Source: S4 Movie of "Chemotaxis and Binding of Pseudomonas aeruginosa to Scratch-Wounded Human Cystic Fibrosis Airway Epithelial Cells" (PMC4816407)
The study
The authors grow human cystic fibrosis airway epithelial cells (CFBE41o-) as confluent layers on coverglass, add the bacterium Pseudomonas aeruginosa, scratch the layer with a needle while filming, and test what bacterial and epithelial factors matter for how the bacteria behave.

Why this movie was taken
It is the CF half of a comparison between CFBE41o- cells and the same line corrected with CFTR. PAO1 bacteria expressing GFP (about 2 per epithelial cell) are in the Ringer solution over the cells. The single grey panel appears to be the green channel, so bright spots and short streaks are bacteria; the epithelial cells are unlabelled and are not expected to show. The layer is scratched with a needle in the field of view about 2 min into the recording. Confocal imaging, 20x objective, focused about 2-5 µm above the cell layer. The general methods give one image every 20 s and the figure legend gives 20 min of imaging; the interval for this 40-frame file is not certain. No clock or scale bar is visible in the frames shown.

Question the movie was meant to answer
How are the bacteria distributed and how do they move over CF epithelial cells before and after a scratch wound, and does this change with time?

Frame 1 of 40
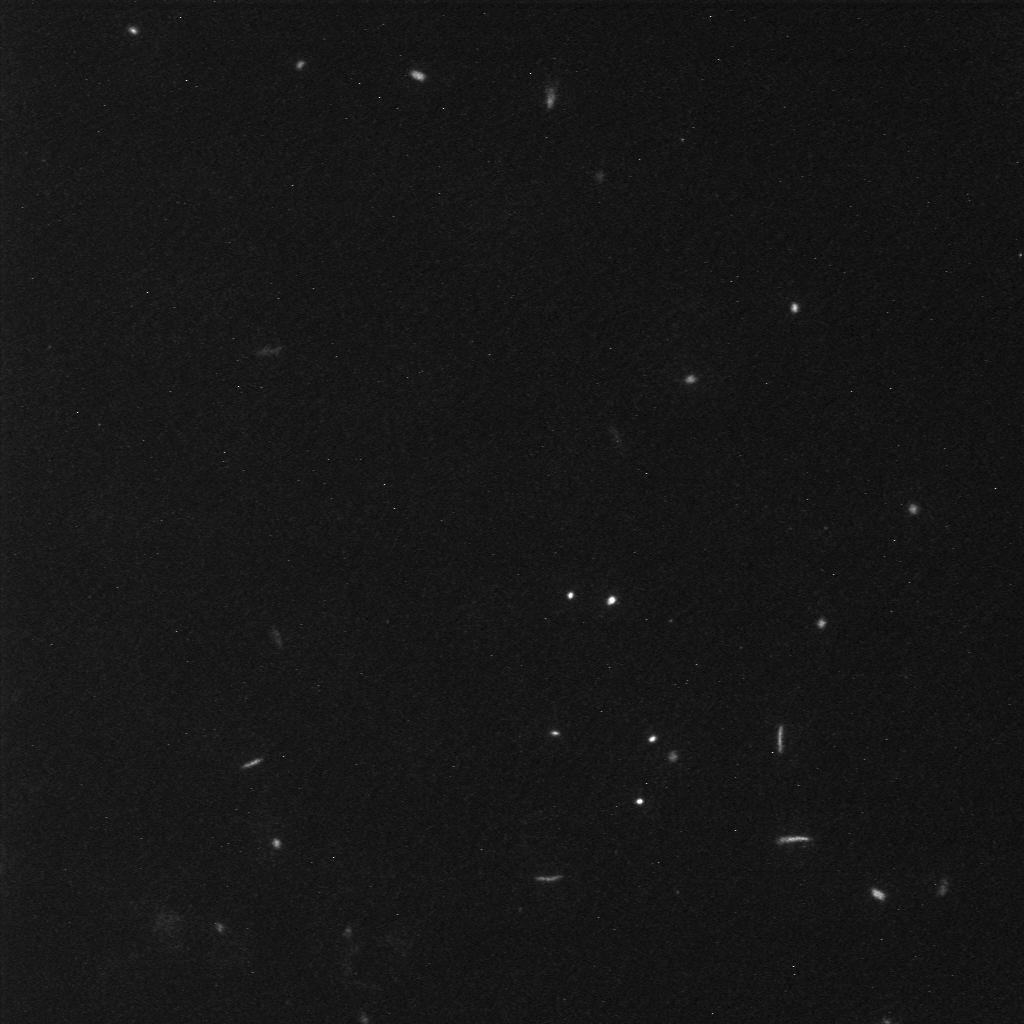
The system pairs a confluent layer of CF airway epithelial cells, unlabelled and so invisible here, with GFP-expressing PAO1 in the Ringer solution above. CFBE41o- cells lack functional CFTR, the apical channel that carries chloride and bicarbonate. While intact, the layer's tight junctions keep its basolateral membranes and matrix away from the bacteria. *P. aeruginosa* is known to swim with a single polar flagellum, steer by chemoreceptors that sense dissolved compounds, and attach using pili and other adhesins. The needle scratch will break cells, probably spilling their contents and exposing hidden surfaces, so the test is whether the bacteria respond by changing where they go and how they move.

At this starting point, before the expected scratch, PAO1 are sparse and dispersed: a few dozen lie singly across the field, somewhat more toward one side, with no dense cluster or line. Several leave streaks much longer than a single rod should look at this magnification, which suggests swimming during the scan, in differing directions. Compact bright spots may be slow, attached or end-on bacteria; one frame cannot separate these. Fainter, blurred ones probably lie above or below the focal slice, which samples only part of the added population.

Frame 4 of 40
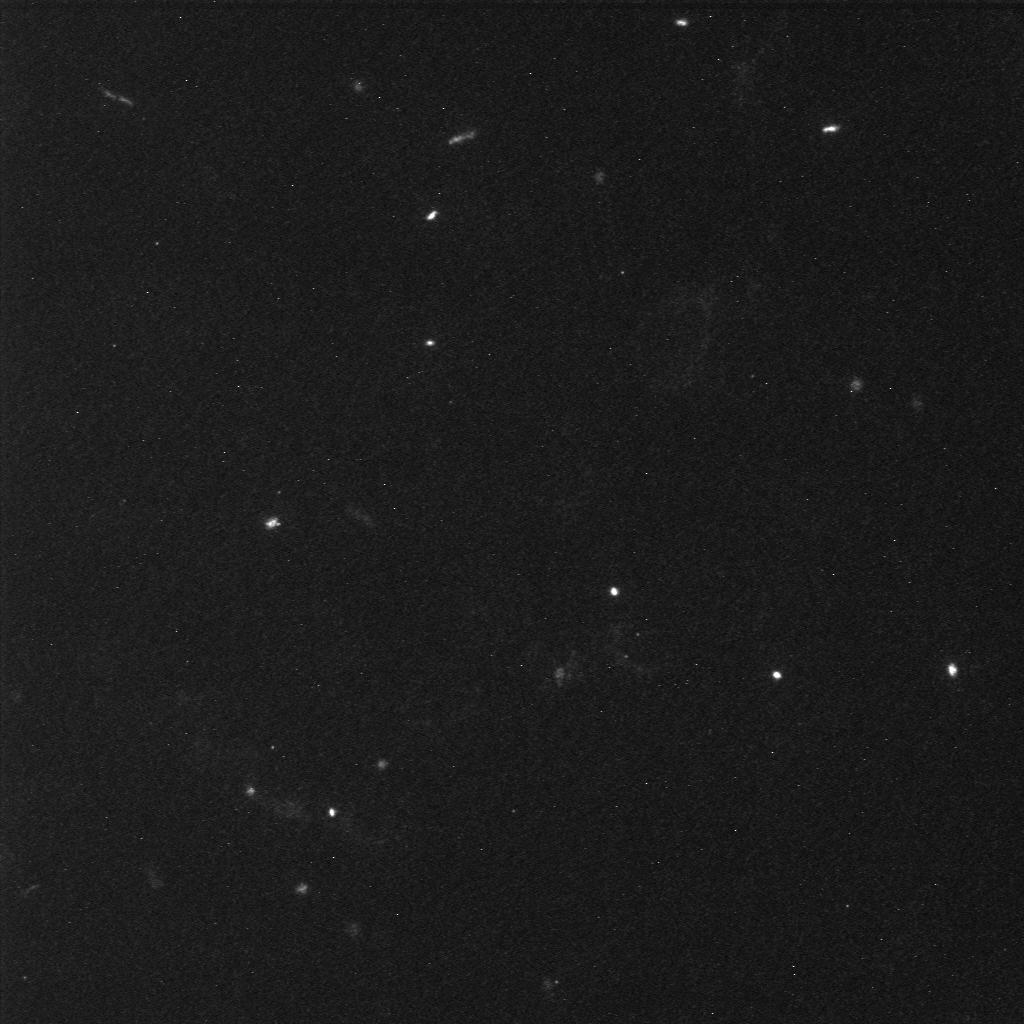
PAO1 remain dispersed, with no patch of the epithelium gathering them, as expected if the layer offers no localized cue or attachment site. Most have changed position between successive frames, and streaks still point in varied directions, consistent with swimming through the thin focal slice. Several compact bacteria behave differently: between the second and third frames they shift by similar distances in roughly the same direction, which suggests passive drift in the Ringer solution rather than flagellar swimming. A faint spot holds its position throughout, so it is probably attached.

Between the third and fourth frames the epithelium itself changes. The faint hazy patches that had kept their sites disappear, together with two bacteria held among them, and new dim patches replace them elsewhere, including the partial outline of a ring and an arc. So abrupt a change probably marks the needle passing through or beside this part of the layer and lifting or tearing cells, at about 1-1.5 min, although a focus shift could contribute and no bare wound edge can be made out. Bacterial numbers have not risen, so there is no sign yet of attraction.

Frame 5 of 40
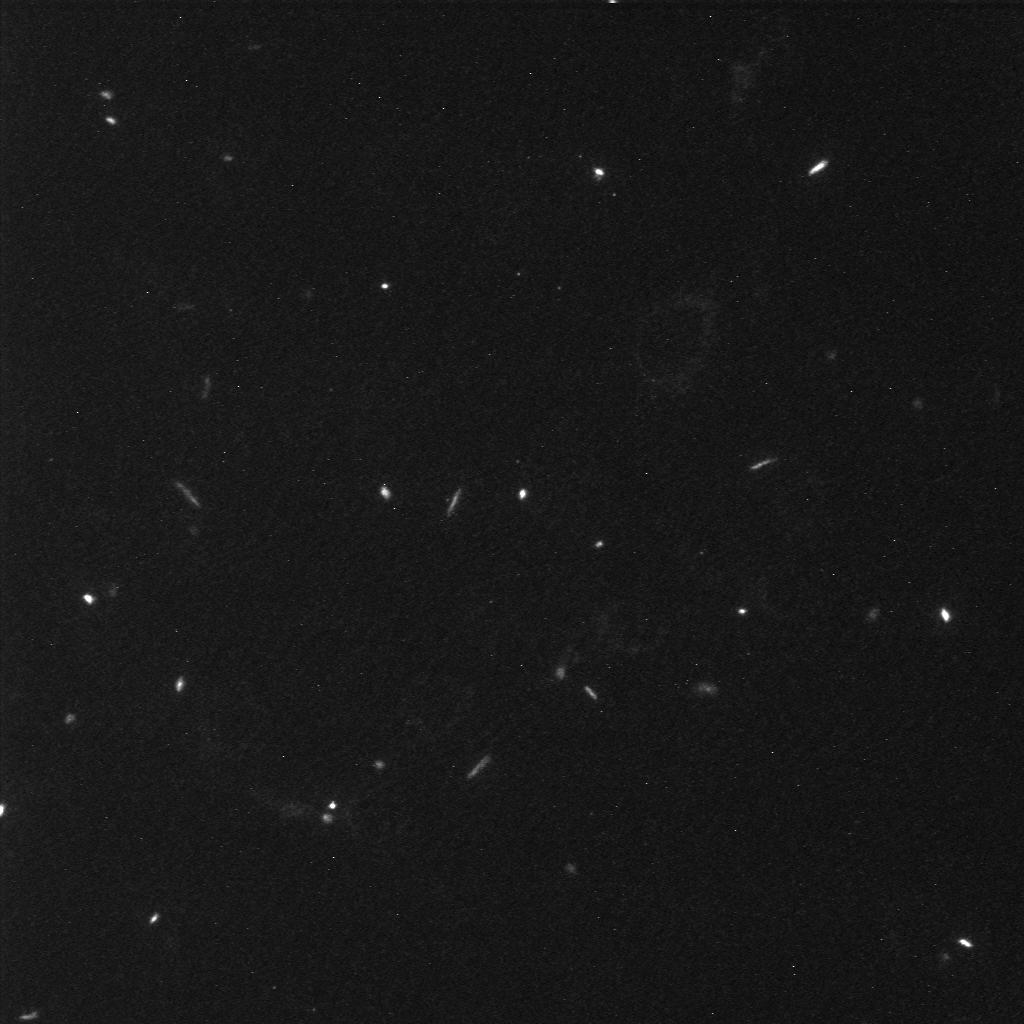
PAO1 are still swimming over the layer without a shared destination: most bright bacteria have changed position, and the streaks run in varied directions. More bacteria lie in the slice than a frame ago, but the newcomers are scattered, so this looks more like normal traffic through a thin focal plane, or a small focus shift, than recruitment. A few stay put, including a close pair and some dim spots lower in the field, and are probably attached to the epithelium or its debris. One hazy spot becomes sharp at nearly the same site, perhaps a bacterium settling into focus or a different one arriving there.

The hazy patches noted earlier keep their places and one now resolves as a faint closed ring, so they probably belong to the layer rather than drifting in fluid. Raised, weakly autofluorescent epithelial cells or a domed patch could produce this, as could a small focus change. No scratch edge or bacterial gathering is visible.

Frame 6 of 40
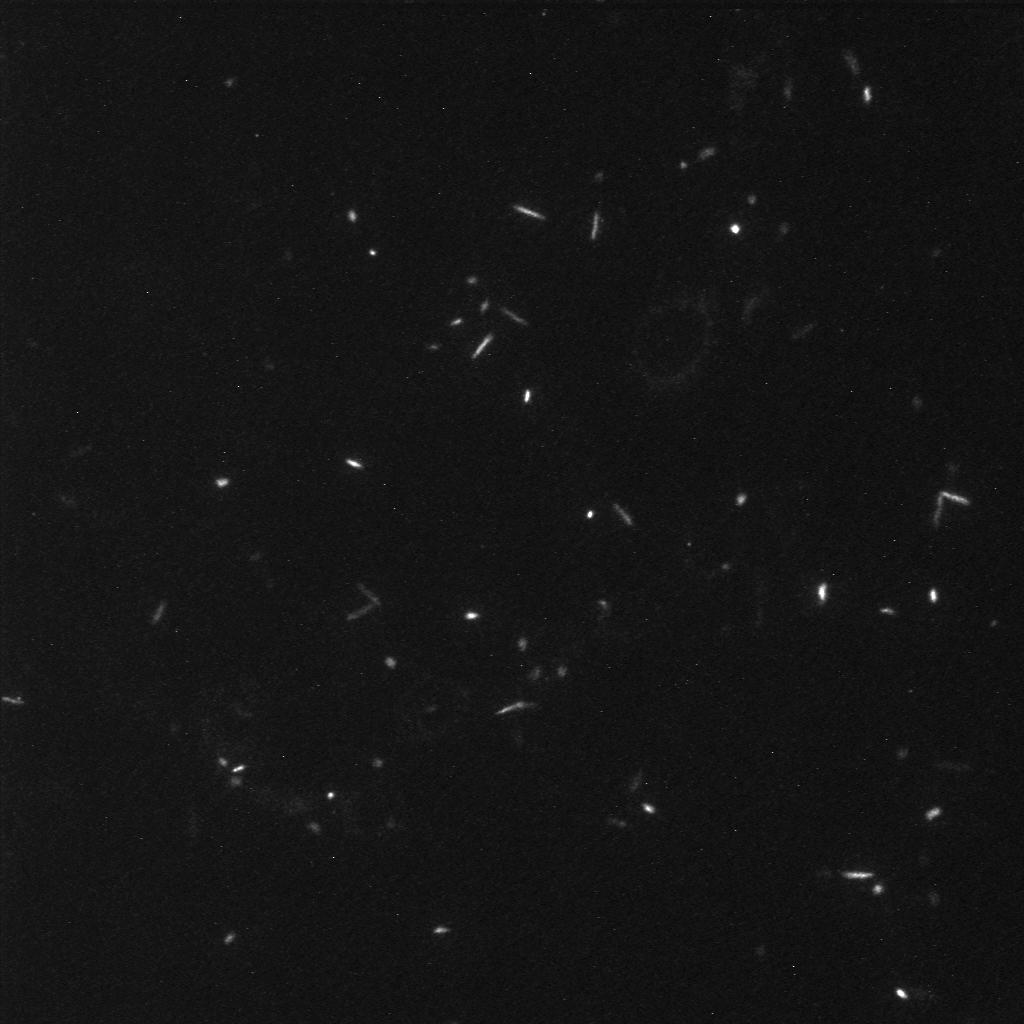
More PAO1 are now swimming through the slice just above the epithelium, roughly half again to twice as many as a frame ago, but they have not converged on one site. The newcomers appear in many places, including a loose group of about six where the layer had looked empty. Their streaks point in different directions, so this group is more likely several active swimmers than a clump carried by flow. Two V-shaped traces suggest bacteria turning sharply or reversing during the scan, as *P. aeruginosa* is known to do, although two crossing swimmers could look the same.

The rise could be an early response to released cell contents, but fluid mixing by the needle, a focus shift or chance traffic would also fit. The faint ring keeps its place, supporting a structure in the layer, and no wound edge is visible. The close pair I called probably attached is no longer in the same arrangement, so at least one was loosely held or mobile.

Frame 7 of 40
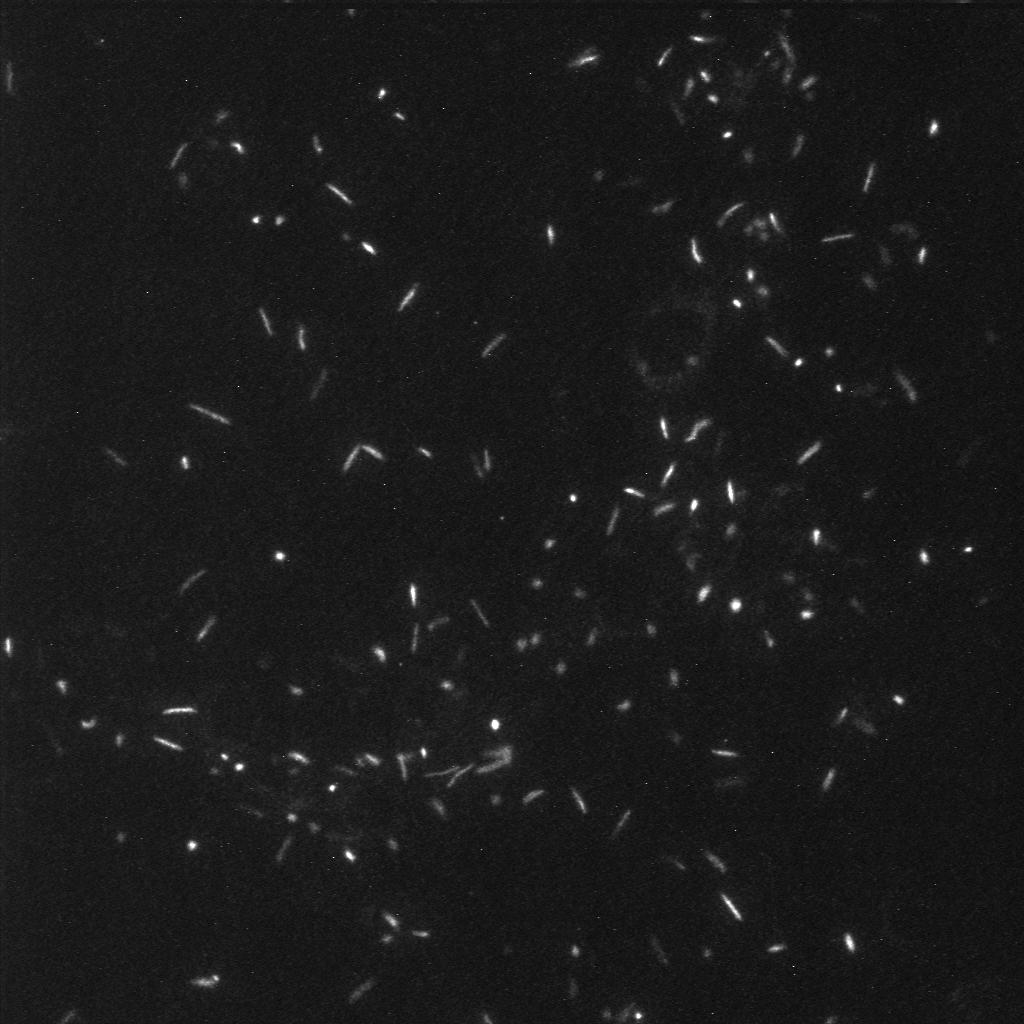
PAO1 are now entering the slice above the epithelium in much larger numbers, and their distribution is becoming uneven. Nearly three times as many are visible as a frame ago, and the number leaving long streaks rises even more steeply, so chance traffic is a much weaker explanation. They gather loosely in several places, mainly through the upper and middle parts of one side of the field and around the hazy patches low on the other side, while areas between stay sparse. This could be early chemotaxis toward material leaking from damaged cells, although mixing by the needle or a focus shift could also contribute.

Most newcomers still look motile: their streaks point in many directions, unlike carriage by one current, and bent traces suggest turns or reversals. A few dim bacteria hold their sites between frames and are probably attached. Two dim spots now sit on the faint ring's rim, and a small dim cluster lies nearby, possibly bacteria settling on raised or damaged epithelial cells. No wound edge can be identified yet.

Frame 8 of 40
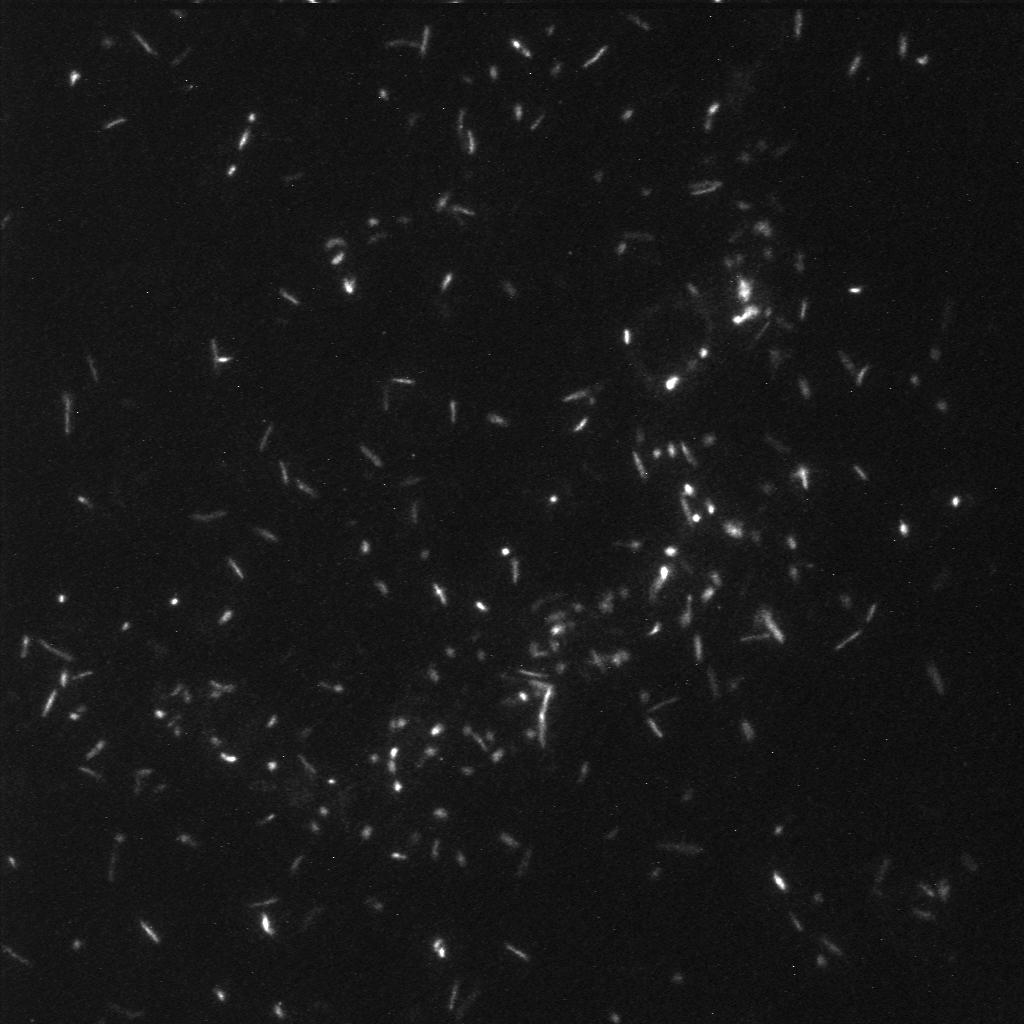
PAO1 are now concentrating along one continuous track over the epithelium. The loose gatherings of the last frame have joined into a curved band that runs down past the faint ring and sweeps across to the hazy patches on the other side. This is probably where the needle damaged the layer, though the unlabelled cells hide any edge. A focus shift or mixing alone would not easily enrich such a band, so chemotaxis toward leaking cell contents becomes more likely.

Outside the band, long streaks still point in all directions, so bacteria there keep swimming. Within it, compact spots are more common, suggesting slowing or attachment, although staying put must be confirmed in later frames. Three bright bacteria now sit on the ring's rim while its interior stays empty, as expected if they touch the outside of a raised or swollen cell body cut by the focal slice. Bright clumps beside it may be several bacteria on damaged cells or debris.

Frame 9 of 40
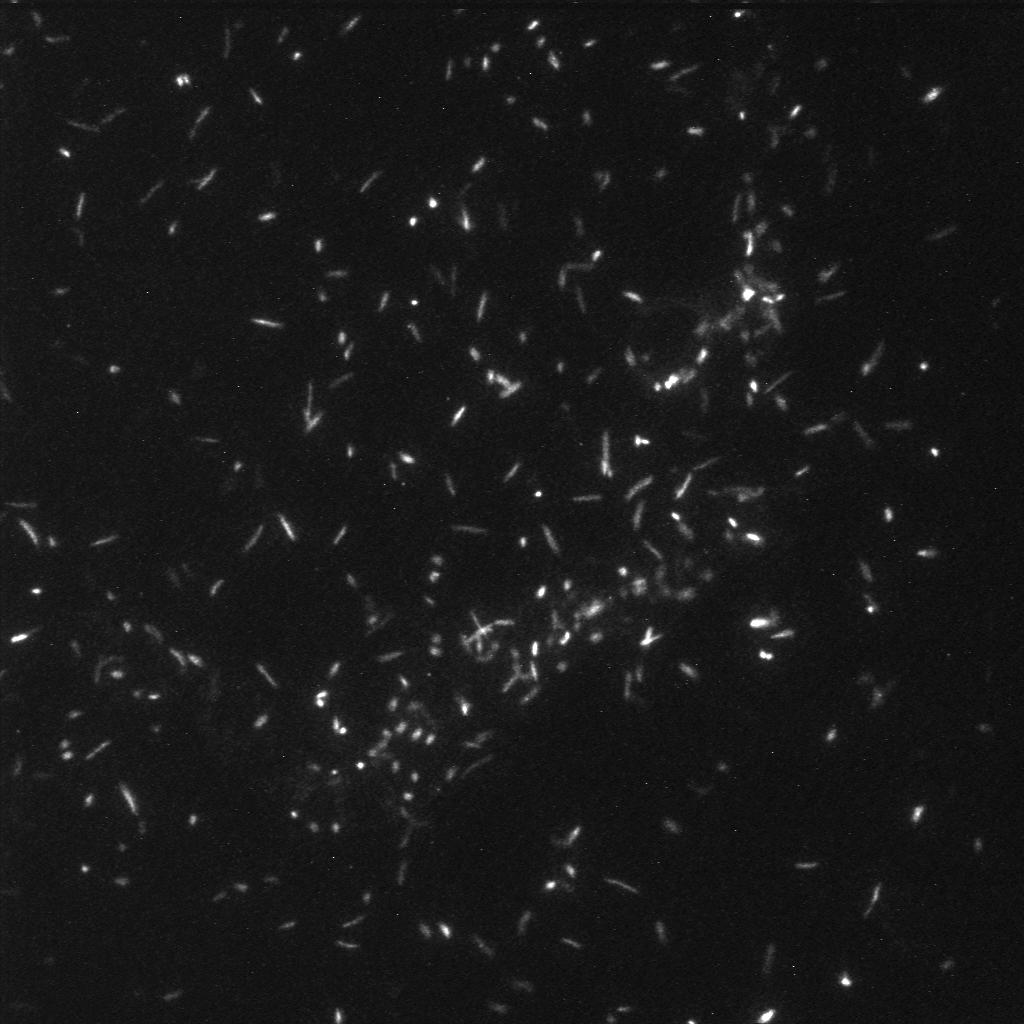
PAO1 keep arriving over the epithelium: about a quarter more are visible than a frame ago, and the side enclosed by the curved band fills even faster. The band itself stays along the same track and is two to three times as crowded as the layer on either side, with its diagonal arm tightening between the hazy patches and the side below the ring. Individual bacteria there are still exchanging. A persistent band with changing members, fed by more swimmers, fits recruitment toward a localized source, probably leaking damaged cells. Most compact spots between the ring and this arm have been replaced by swimming streaks, so my suggestion of widespread attachment there was too strong.

The ring is different: bacteria on its lower rim hold nearly the same sites and gain neighbours, and a dim chain now joins them to the clump beside it. These are the best candidates for attachment, probably to an exposed or damaged cell surface, while the interior stays empty. Zigzag and star-shaped traces nearby suggest frequent turns or reversals, as expected of bacteria searching a chemical gradient, though crossing swimmers could produce some of them.

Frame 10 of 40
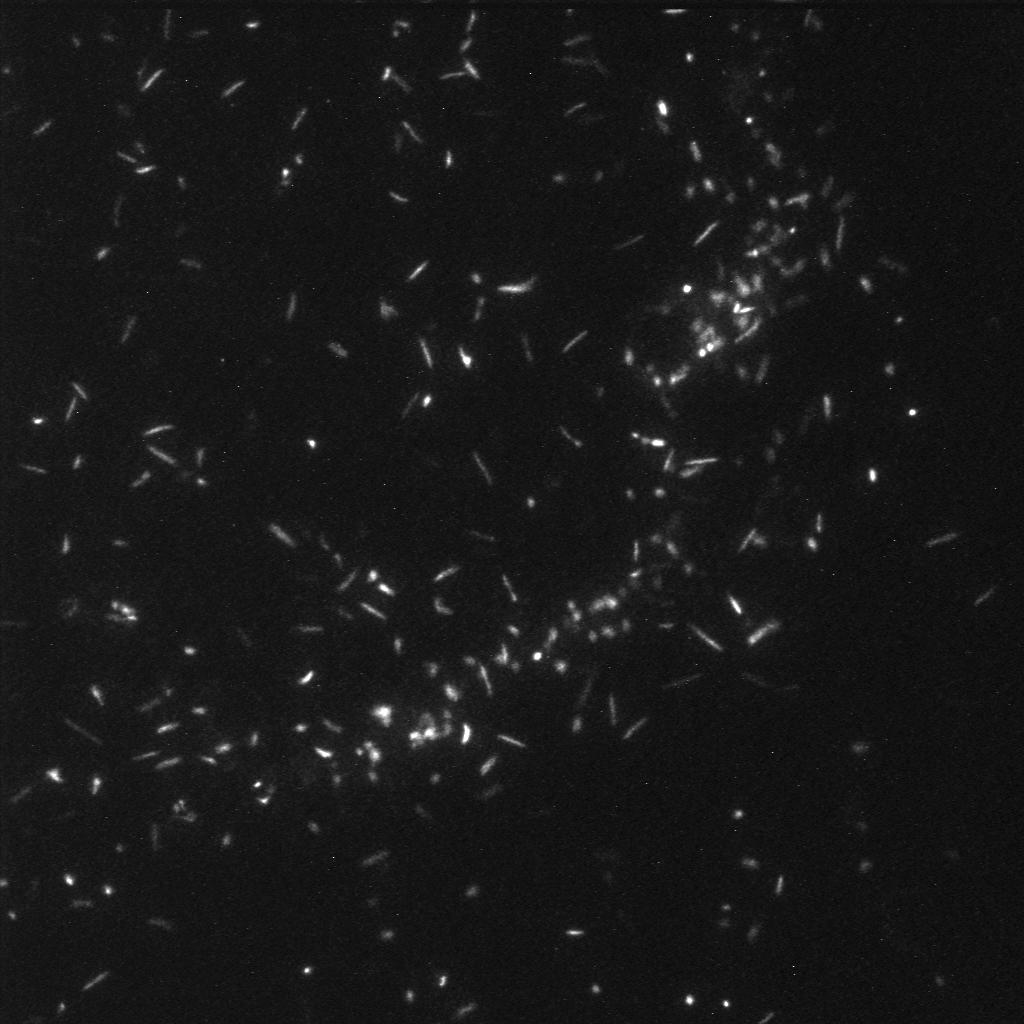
PAO1 are now resolving the track more sharply: they line a narrower diagonal arm, pack more densely along the ring's outer side, and leave the area between the two much emptier than a frame ago. About a seventh fewer are visible overall, the first fall since they began to arrive, so this looks like nearby swimmers redistributing, with others leaving the thin slice, and not a fresh influx. Chemotaxis toward leaking cells, followed by retention at the damage, would explain it.

Attachment has better support only at the ring, where bacteria on the left and lower rim stay at or near their sites. Exposed matrix or damaged membrane probably provides the hold. Along the diagonal arm, hardly any bacterium can be shown to have kept its site since the last frame, so that crowd is still mostly traffic. The bright clump beside the ring, which I suggested was attached, has not kept its site or shape, so it was at least partly mobile. Away from the track, streaks still point in varied directions, so swimming continues.

